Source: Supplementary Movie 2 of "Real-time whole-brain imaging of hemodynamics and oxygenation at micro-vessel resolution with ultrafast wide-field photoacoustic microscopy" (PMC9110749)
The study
The authors build a fast photoacoustic microscope (laser pulses absorbed by haemoglobin produce ultrasound) with two wavelengths, 532 and 558 nm, and use it to film blood vessels over the whole cortex of living mice under several challenges.

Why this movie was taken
It is the hypoxia test. An isoflurane-anaesthetised C57BL/6 mouse with a whole-cortex cranial window breathes 21% oxygen for about 6 min, then 3% oxygen for 2 min; this cycle is done three times over 30 min. Left: vessels at 532 nm (grey). Right: oxygen saturation of haemoglobin (sO2) from both wavelengths, in colour; no colour bar is printed, but red is probably high and green to blue lower. Below: plots against time of oxygenation, diameter and vessel area (%); red and green traces are probably arteries and veins, but are not labelled. Images are deep-learning upsampled. Clock in minutes; scale bar 1 mm.

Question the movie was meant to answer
Do blood oxygenation and vessel size across the cortex respond to changes in inhaled oxygen, how quickly and reproducibly, and do vessel types differ?

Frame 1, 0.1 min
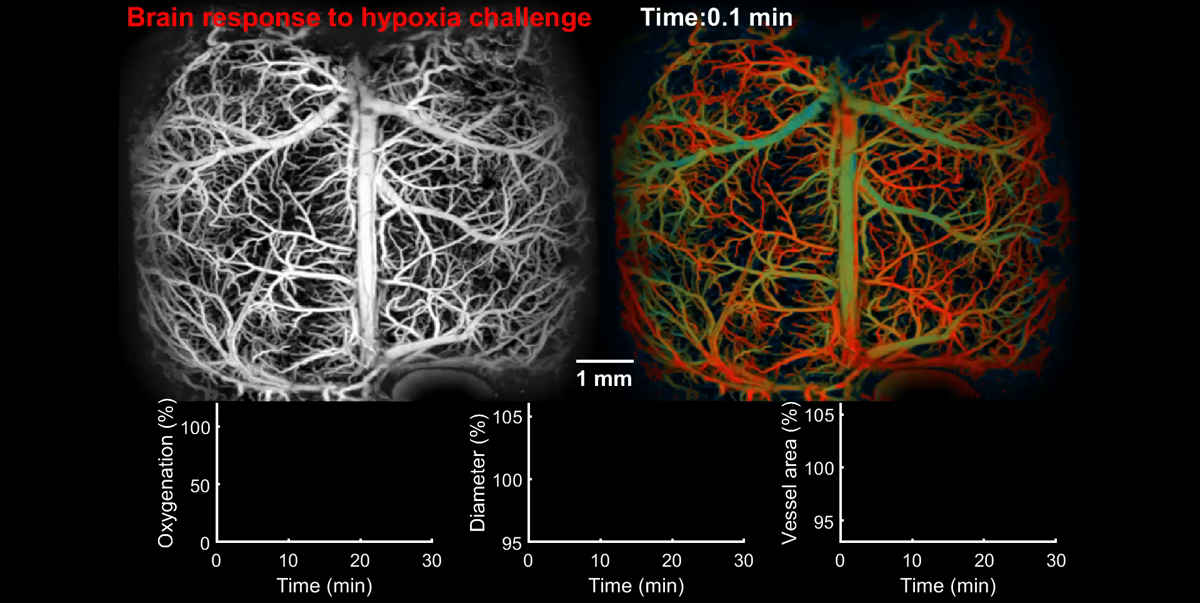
The mouse cortex is supplied by pial arteries that spread over its surface and send arterioles down into the tissue. Capillaries there give up oxygen, and veins carry the blood back to the surface and into the large midline channel, the superior sagittal sinus. Haemoglobin itself provides the contrast, so the vessels appear without dye, and its two-wavelength absorption reports how much oxygen it still carries.

The animal is at baseline on 21% oxygen, and its cortex is extracting oxygen normally: slender branching vessels with high apparent sO2, probably arteries, interleave with lower-sO2 trees whose tributaries merge into broad trunks and the sinus, as expected of veins. That gap reflects the balance between flow and oxygen consumption. Both hemispheres look well perfused, and the plots are still empty.

Breathing 3% oxygen should push arterial haemoglobin down the steep part of its dissociation curve. In other work, hypoxia relaxes arteriolar smooth muscle through adenosine, nitric oxide and potassium channels, raising flow to defend delivery. Two things could blunt this here: isoflurane already dilates cerebral vessels, and severe hypoxia can lower blood pressure. The three cycles test whether saturation and calibre change together, recover, and differ between arteries and veins.

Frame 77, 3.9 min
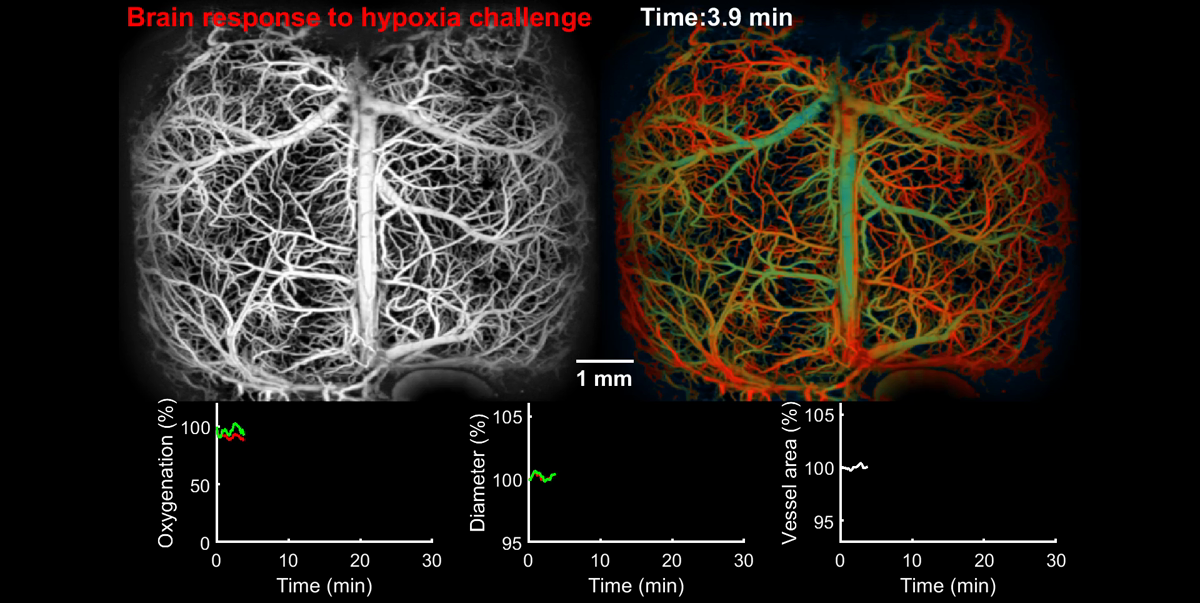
The cortex is still in its normoxic steady state: its vessels hold calibre while blood oxygenation wavers around baseline. Mean diameter and total vessel area stay within about 1% of their starting values, and both oxygenation traces wander between roughly 88 and 102%. A value above 100 suggests that the traces are normalised, so their heights probably do not give absolute sO2.

The sinus and several of its tributaries carry somewhat less saturated blood than at the start, while slender, probably arterial branches remain highly saturated. Venous blood would desaturate first if flow sagged slightly or consumption rose, because arterial saturation is set mainly in the lungs. Slow vasomotion or drifting anaesthetic depth could cause this, but the shift waxes and wanes, and neither trace shows a sustained fall, so measurement noise is also possible.

This baseline sets the bar: a hypoxic response must exceed swings of about ten percentage points in oxygenation and about 1% in calibre.

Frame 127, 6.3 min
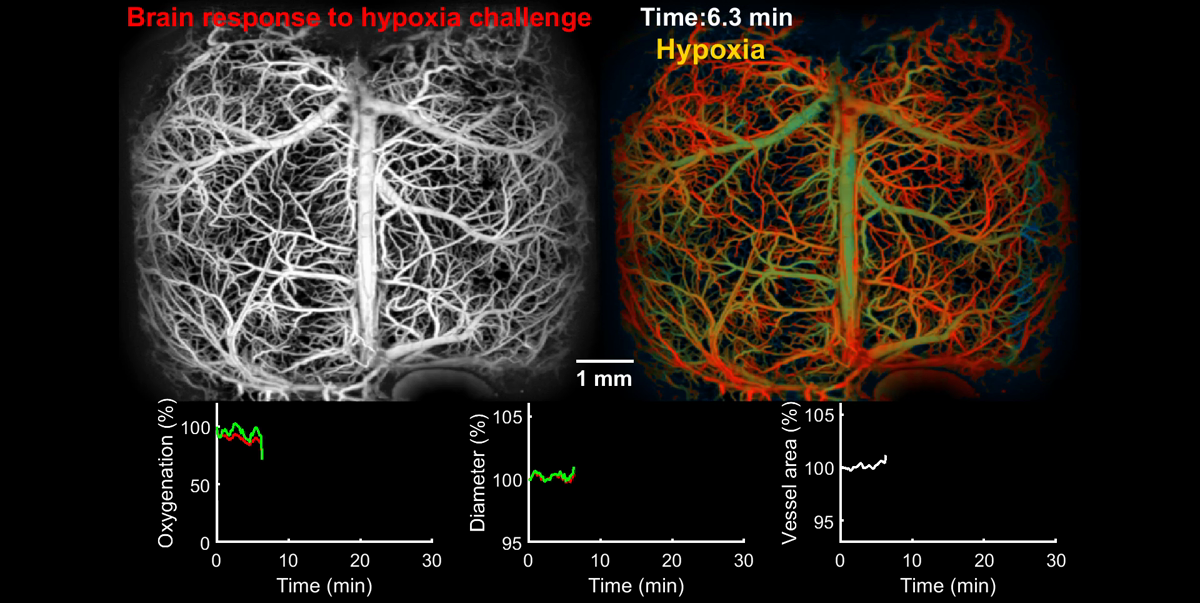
The cortex is only now starting to feel the low-oxygen gas: the hypoxia label came on about 18 s ago, at 6.0 min, and until this moment blood loaded before the switch kept arriving. Filling of the tubing and lungs probably explains most of that delay. Just before the turn, slender branches, tributaries and the sinus even gain some saturation together, to the top of their baseline range; a deeper breath or a brief rise in flow could do this.

The saturation map has barely turned down: only vessels along one lateral margin lose oxygen strongly, while the sinus and most branches keep their baseline saturation. A one-sided edge could mean early blood arrival, a scan that reached that side last, or poor sO2 estimates where signal is weak. The probably venous oxygenation trace already stands at about 72%, ahead of the map; if the plots are averaged over time, they would fall early in this way, so the map is the safer guide to onset. The other trace is partly hidden.

Mean diameter and vessel area reach about 101%, only at the edge of baseline variation, and area was already creeping up. Dilation is therefore not yet established.

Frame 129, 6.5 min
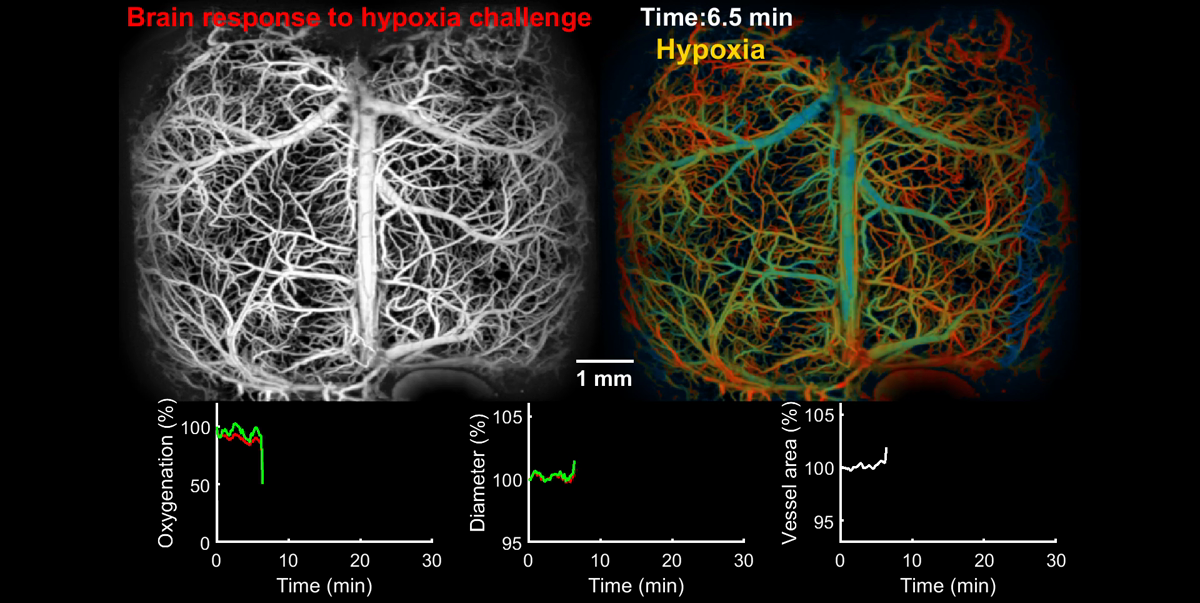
Hypoxia has now reached the whole cortex. The lungs load less oxygen onto haemoglobin while the tissue keeps extracting it, so both sides of the circulation desaturate. The sinus and its large tributaries lose oxygen most conspicuously, and many slender, probably arterial branches also fall in both hemispheres, though they remain better saturated than the veins. The visible oxygenation trace drops from about 72 to 50% within about six seconds, with no sign of levelling; the other remains hidden, so the two vessel types cannot yet be ranked.

Vessels are beginning to widen: diameter reaches about 101.4% and area nearly 102%, now beyond baseline. This fits early smooth-muscle relaxation or passive distension by pressure, and 532 nm absorption depends little on oxygenation. The compensation is small beside the oxygen loss.

The lateral band has a sharp, straight inner edge and still leads the rest, while better-saturated vessels persist outside it. Scan order alone explains that poorly; local physiology or an edge-related sO2 error remains possible.

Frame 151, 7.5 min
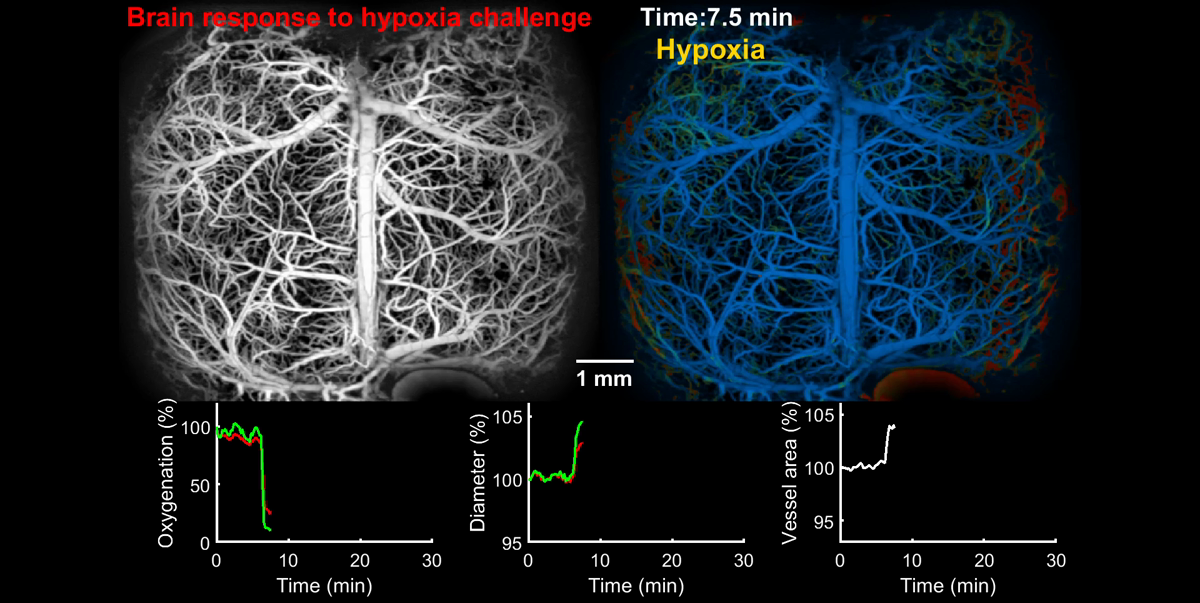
The cortical circulation has reached a severe new low-oxygen state. Both oxygenation traces collapse within about 20–30 s and then nearly level off, at about 11% for the probably venous trace and 25% for the probably arterial one. The sinus and its trunks bottom out first, while slender branches stay slightly better saturated for longer, as expected if tissue strips the last oxygen from poorly loaded arterial blood. The plateau probably means that haemoglobin has come close to balance with the 3% gas.

Vessels keep widening after saturation has largely levelled, to about 104.6% in the probable veins and 103% in the probable arteries, while total area flattens near 104%. This lag fits vasodilator signals relaxing arterioles, with veins distending passively under greater inflow; flow itself is not measured. The larger venous change is tentative, because the traces are unlabelled.

The lateral margin, which led the fall, is now mostly as depleted as the rest, but scattered vessel segments there still read highly saturated beside depleted neighbours. Such a patchwork is hard to explain by blood supply, so an edge-related sO2 error is likelier than local physiology.

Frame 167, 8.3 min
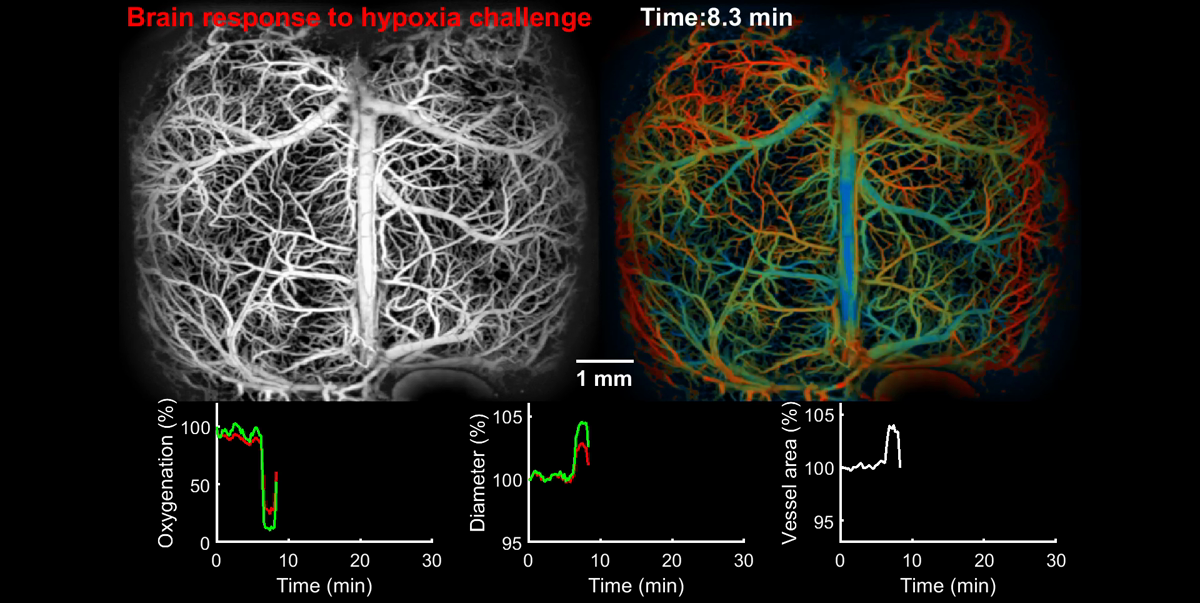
The cortex holds its low-oxygen plateau until the hypoxia label disappears, then reoxygenates abruptly. For about ten seconds almost nothing changes, probably while fresh gas washes out the tubing and lungs. Slender branches, mainly in one hemisphere, then regain oxygen first, and within another few seconds recovery spreads across both hemispheres. The probably arterial trace leads, reaching about 60%, with the probably venous one close behind at about 53%, which supports those identities. Large draining veins remain less saturated, and the middle of the sinus is still deeply desaturated. That order follows blood transit: reloaded arterial blood must cross the capillaries before it reaches the collecting vessels.

The vessels are narrowing too. Diameters fall to about 102.6% and 101.2%, while total area returns to baseline. Smooth muscle probably regains tone as the hypoxic drive fades. However, area starts slipping slightly before oxygenation visibly rises, so falling blood pressure, or a signal-dependent measure of area, could also contribute.

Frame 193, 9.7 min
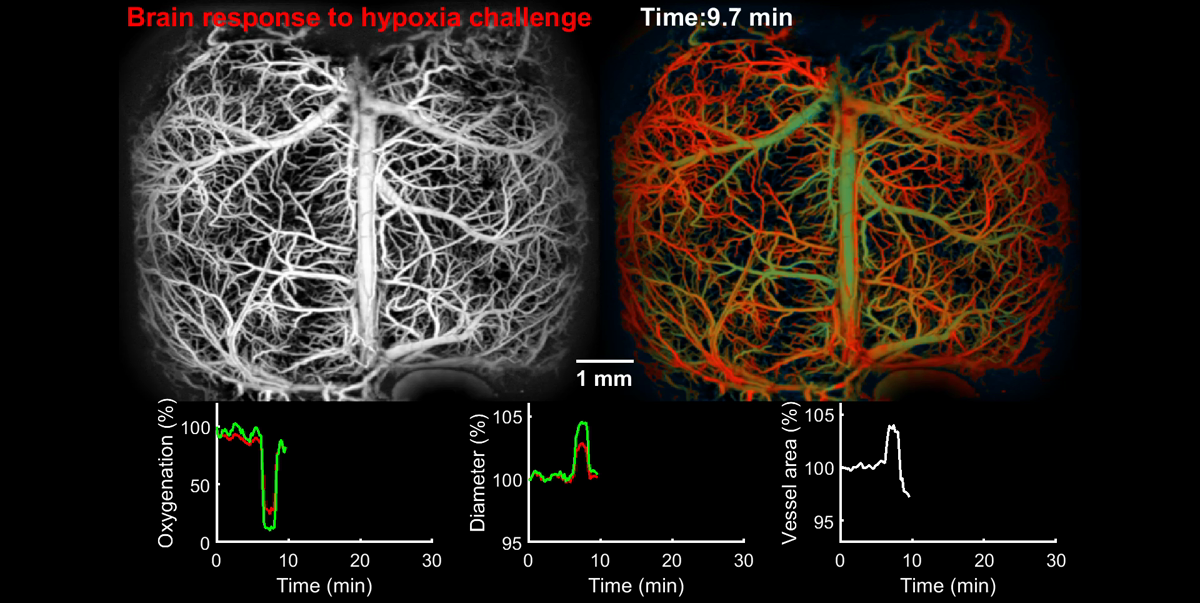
The cortex has mostly restored its oxygen supply, and its vessels have lost their hypoxic dilation. Reloaded blood has now crossed the capillaries: within about 20 s the middle of the sinus leaves its deep desaturation, and its tributaries recover with it. The visible oxygenation trace peaks near 88% by about 9 min, then sags and ends near 82%, just below its baseline range. The large veins still lag behind the slender, probably arterial branches, so the normal arteriovenous gap is back. The late sag is no larger than baseline swings, but less flow as the vessels narrow could also lower venous saturation.

Both diameter traces settle within about 0.5% of baseline by roughly 9 min, so the dilation is reversible. Vessel area, however, keeps falling, to about 97%. The smallest vessels may be constricting or carrying fewer red cells, perhaps because hyperventilation lowered CO2 or blood pressure fell; neither is measured. A weaker signal dropping fine vessels below the detection threshold would look the same.

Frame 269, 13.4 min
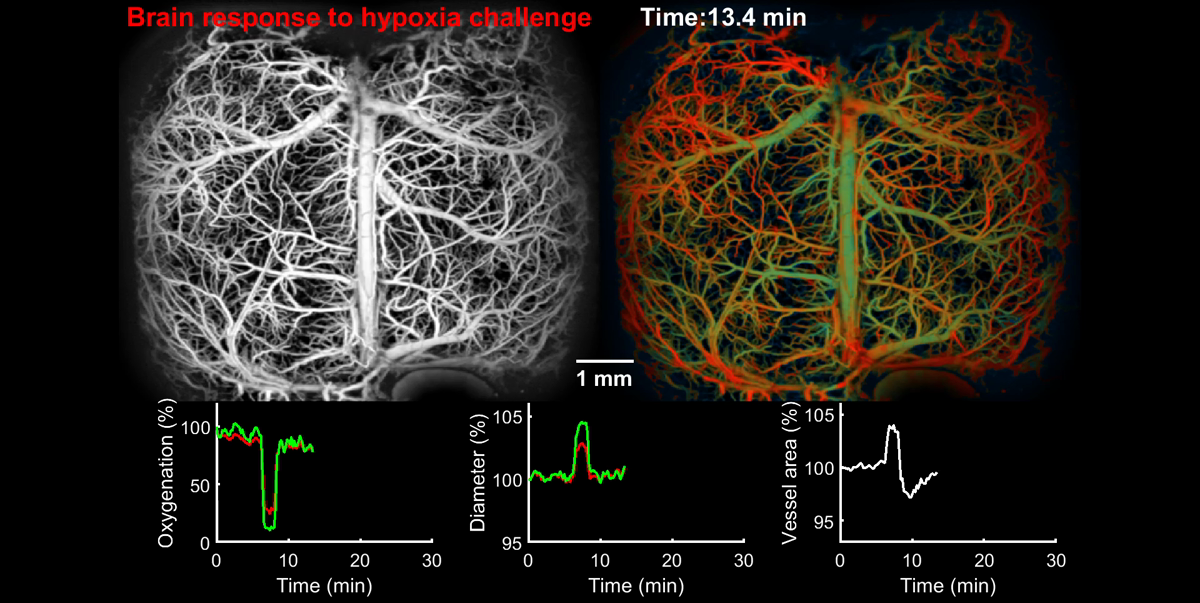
The cortex settles back into normoxia without fully returning to its starting state. The visible oxygenation trace mostly wavers between 80 and 90% and ends near 79%, lower than most of the first baseline. On the saturation map the shortfall lies in the slender, probably arterial branches: the sinus and its tributaries drift down toward the end of the interval but stay within their first-baseline range, whereas the slender branches end below theirs. A fall mainly on the supply side hints at poorer lung loading under anaesthesia rather than slower cortical flow or greater extraction, which would lower veins most; sO2 drift is possible. The trace was already sagging before hypoxia, so this is not clearly an after-effect.

Vessel area climbs slowly from about 97 to 99.5%, so its undershoot was largely reversible and permanent signal loss is unlikely. Mean diameters stay near baseline until a late rise to about 101%, so fine vessels may be refilling with red cells as tone or pressure normalises; changing detectability could look the same.

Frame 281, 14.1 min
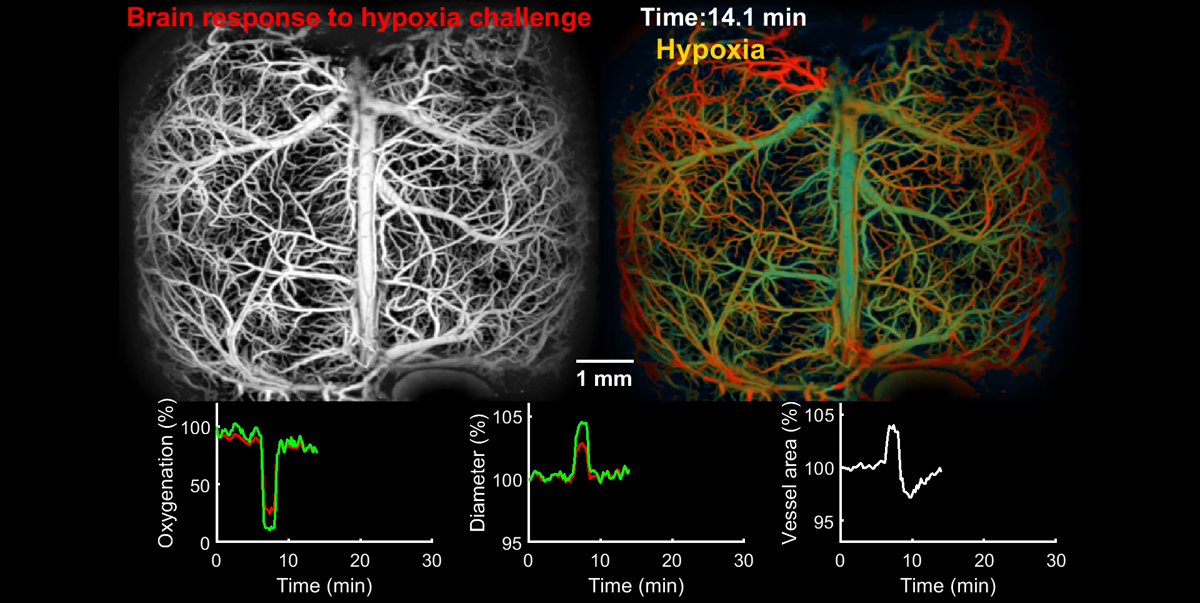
The second low-oxygen challenge has just begun, but the cortex is still running on blood loaded before the switch. The visible oxygenation trace sits near 78%, within its recent wavering, and the arteriovenous gap persists: the sinus and its tributaries remain less saturated than many slender, probably arterial branches. The hypoxia label has only this moment appeared, so low-oxygen gas is probably still filling the tubing and lungs. In the first challenge saturation on the map began to fall about 18 s after the label.

Over the preceding half minute, veins and fine branches desaturated together across both hemispheres, the deepest dip of this recovery; they regained part of it within seconds and are slipping again now. Irregular breathing could do this, but so could a shared sO2 error; since it began before the label, it is not the hypoxic response.

Diameter stays near 100.7%, while area finishes its slow recovery to just under 100%. This largely restored vascular bed gives a fair starting point for testing whether dilation repeats.

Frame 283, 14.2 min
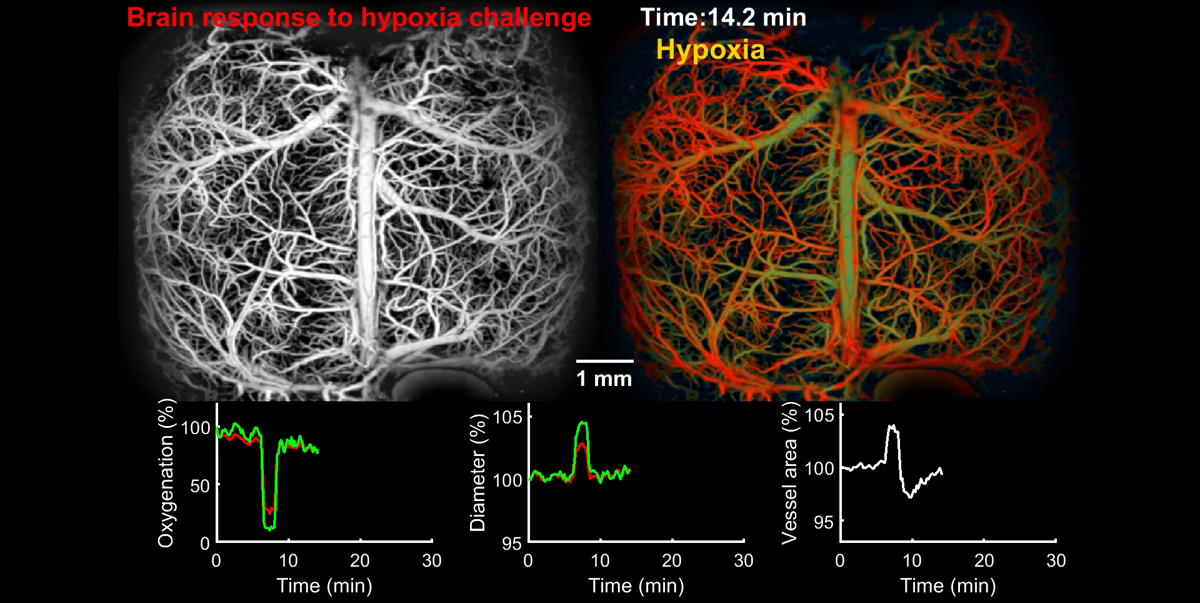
The cortex still shows no hypoxic response: over the six seconds or so since the label appeared, its blood becomes more saturated rather than less. The sinus leaves its lower-saturation state, its tributaries follow, and slender, probably arterial branches rise too, in both hemispheres. They do more than undo the recent dip, reaching the top of their normoxic range. The same upswing preceded the fall in the first challenge, so it may belong to the gas switch. The normal arteriovenous gap remains, and the visible oxygenation trace moves only a few points, to about 80%.

Blood loaded before the switch is probably still reaching the brain while 3% gas fills the tubing and lungs. A deeper breath or a brief rise in pressure and flow at the switch could raise both sides of the circulation, since cortical transit takes only about a second or so in mice; a shared sO2 error remains possible.

Diameter stays near 100.7%, and area slips to about 99.4%, too small to count. Without arterial desaturation, there is as yet little hypoxic drive to dilate vessels.

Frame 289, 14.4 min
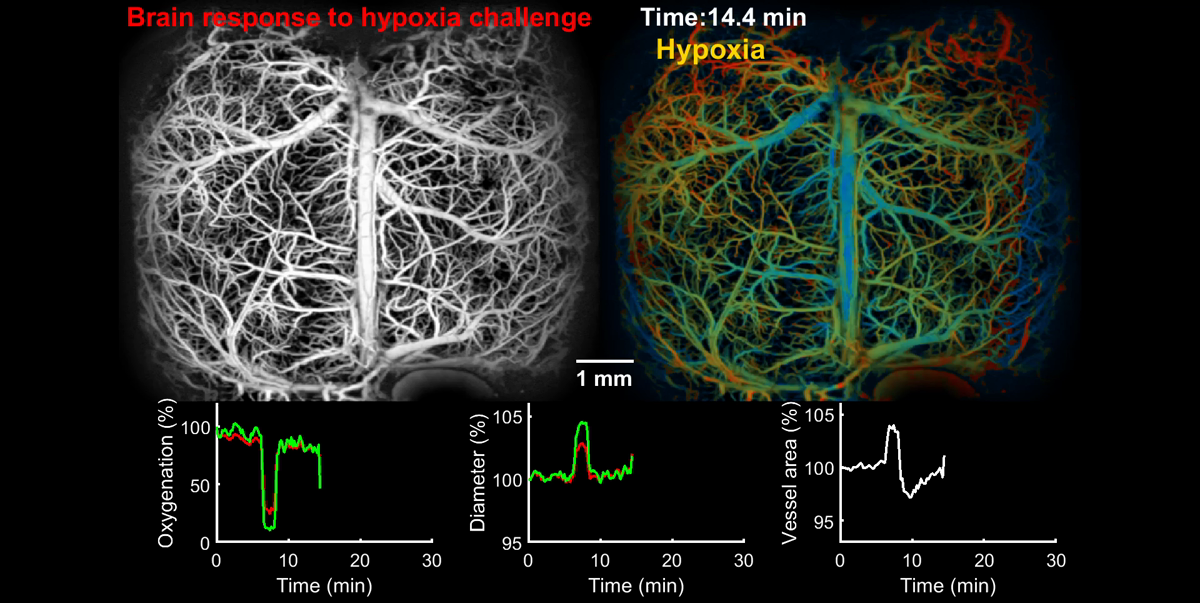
The second challenge has now reached the cortex: after about ten more seconds of running on well-loaded blood, saturation falls abruptly in both hemispheres. The visible, probably venous trace drops to about 47% within roughly ten seconds, close to the first cycle's rate, so the onset looks reproducible. The delay from the label, some 15–25 s, probably reflects gas filling the tubing and lungs.

The sinus and its tributaries desaturate first and deepest; slender, probably arterial branches follow but stay better saturated. Low-oxygen blood must arrive through arteries, yet the flat top of haemoglobin's dissociation curve probably hides their early loss, whereas venous blood already sits on the steep part.

Diameter rises to nearly 102% and area to about 101%, so the vessels are starting to widen as oxygen falls. Early smooth-muscle relaxation would fit, with passive distension possible. The same lateral margin desaturates strongly again, favouring an edge-related sO2 error over local physiology.

